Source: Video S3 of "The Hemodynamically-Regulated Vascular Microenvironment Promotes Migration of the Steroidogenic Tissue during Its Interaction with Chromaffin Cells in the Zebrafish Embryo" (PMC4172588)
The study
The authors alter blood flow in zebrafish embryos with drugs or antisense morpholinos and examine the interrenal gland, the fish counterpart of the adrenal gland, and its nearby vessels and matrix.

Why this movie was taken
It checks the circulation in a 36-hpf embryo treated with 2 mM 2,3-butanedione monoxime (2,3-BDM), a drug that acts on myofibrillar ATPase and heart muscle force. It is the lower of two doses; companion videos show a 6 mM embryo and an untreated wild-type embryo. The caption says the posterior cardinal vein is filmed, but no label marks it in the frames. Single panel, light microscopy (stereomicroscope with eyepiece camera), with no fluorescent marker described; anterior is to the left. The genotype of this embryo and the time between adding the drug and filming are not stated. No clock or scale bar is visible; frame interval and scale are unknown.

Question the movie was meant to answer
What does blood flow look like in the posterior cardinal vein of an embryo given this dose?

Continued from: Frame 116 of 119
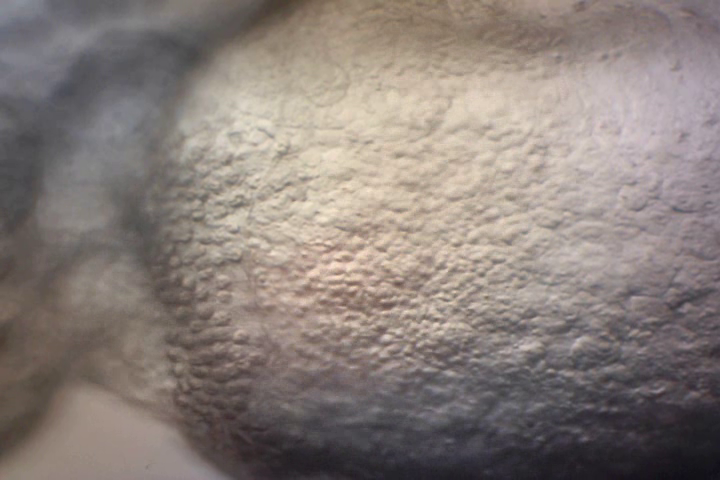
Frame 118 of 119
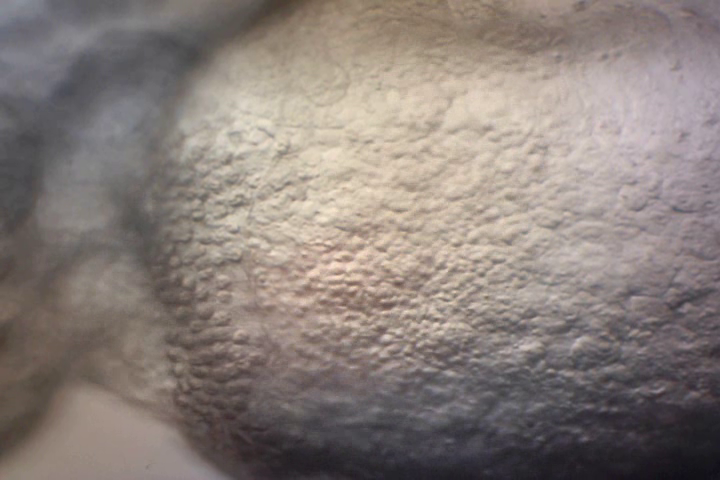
Little of the system can be judged over these last two frames. Near the trunk and in the dorsal part of the common cardinal vein, erythrocytes shift forward by about a tenth of a cell spacing. The haemoglobin-tinted bumps keep the same short rows, and the pericardial tissue stays mottled beside the ordered hatching-gland-like cells. This should not be read as blood or heart stopping, because only the upper part of the camera picture was renewed and the ventral part simply repeats.

The movie therefore ends with flow still running. Recurring pericardial states, matched by forward surges and brief checks of erythrocytes, show that the heart probably still contracts at 2 mM 2,3-BDM and carries venous blood ventrally and anteriorly. The movie does not resolve the posterior cardinal vein apart from the channel it empties into. How far the drug slowed circulation needs comparison with the untreated and 6 mM embryos.

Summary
In a 36-hpf zebrafish, the heart pumps blood into the dorsal aorta, the posterior cardinal veins collect it from the trunk, and the common cardinal veins return it across the yolk. 2,3-BDM weakens myosin-driven contraction, so venous movement reports what pumping remains. Times are frame numbers because the interval is unknown.

Erythrocytes move through a broad channel, probably the common cardinal vein, that runs from the trunk edge ventrally over the yolk and turns anteriorly. Movement is probable by frame 6 and clear from 6–16. Over the movie the cells near the trunk travel about 14 cell spacings, and those in the haemoglobin-tinted patch about 5. Hatching-gland-like cells anterior to the channel keep their rows, creeping by less than half a spacing. The pericardial tissue alternates between mottled and smoother, brighter states (clearest at 14–16, 38–50, 54–56, 62–66, 78–90, 100–102 and 108–116). Return to the mottled state brings a forward surge and slight reddening; the smooth state brings a stall or small backward slip. A heart or inlet that fills and contracts would explain this. Camera pictures repeat and some frames join two pictures, so beat rate cannot be read, and the unchanged ventral half at 116–118 does not show arrest.

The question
At 2 mM 2,3-BDM, venous blood still flows, slowly and in pulses, with net movement toward the heart. The cells advance in every interval from 6 to 116, with brief reversals in the tinted patch (frames 14, 62, 80 and 86).

The companion movies place this between two extremes. In the untreated embryo, cells in the same kind of channel move about three to five times farther per camera picture. At 6 mM, the cells show almost no net movement and keep largely the same arrangement throughout, although the pericardial tissue still changes. This comparison assumes equal magnification and frame rate, which are not stated, and uses one embryo per dose. It fits reduced but unblocked flow.

The posterior cardinal vein named in the caption is not resolved apart from the channel it empties into. At the trunk edge the visible stream runs ventrally and slightly posteriorly, so part of it may come from the anterior cardinal vein. Absolute speed is unknown.

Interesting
First, venous flow is tied to pericardial state, and the tinted patch can reverse briefly as the smooth state arrives. Contraction of the inlet may push some blood back into the vein, perhaps more so when a weakened heart empties poorly. Confidence is high for the pairing, moderate for chamber filling, low for a drug effect on reversal. High-speed imaging of atrium and vein together, with and without drug, would test this.

Second, cells slow from the trunk edge to the tinted patch, where they look crowded. A widening channel would slow them, or static overlying texture may lower the measured movement. Confidence is moderate for the slowing, low for the cause. Fast imaging of gata1:dsRed erythrocytes with kdrl:GFP endothelium would separate cell speed from vessel width.

Third, at 6 mM the pericardial tissue still moves while blood makes almost no net progress. The heart may twitch below the force needed for forward flow, so flow could fail sharply between the two doses. Confidence is low from single embryos. A dose series measuring stroke volume and venous speed in the same fish would show whether there is a threshold.

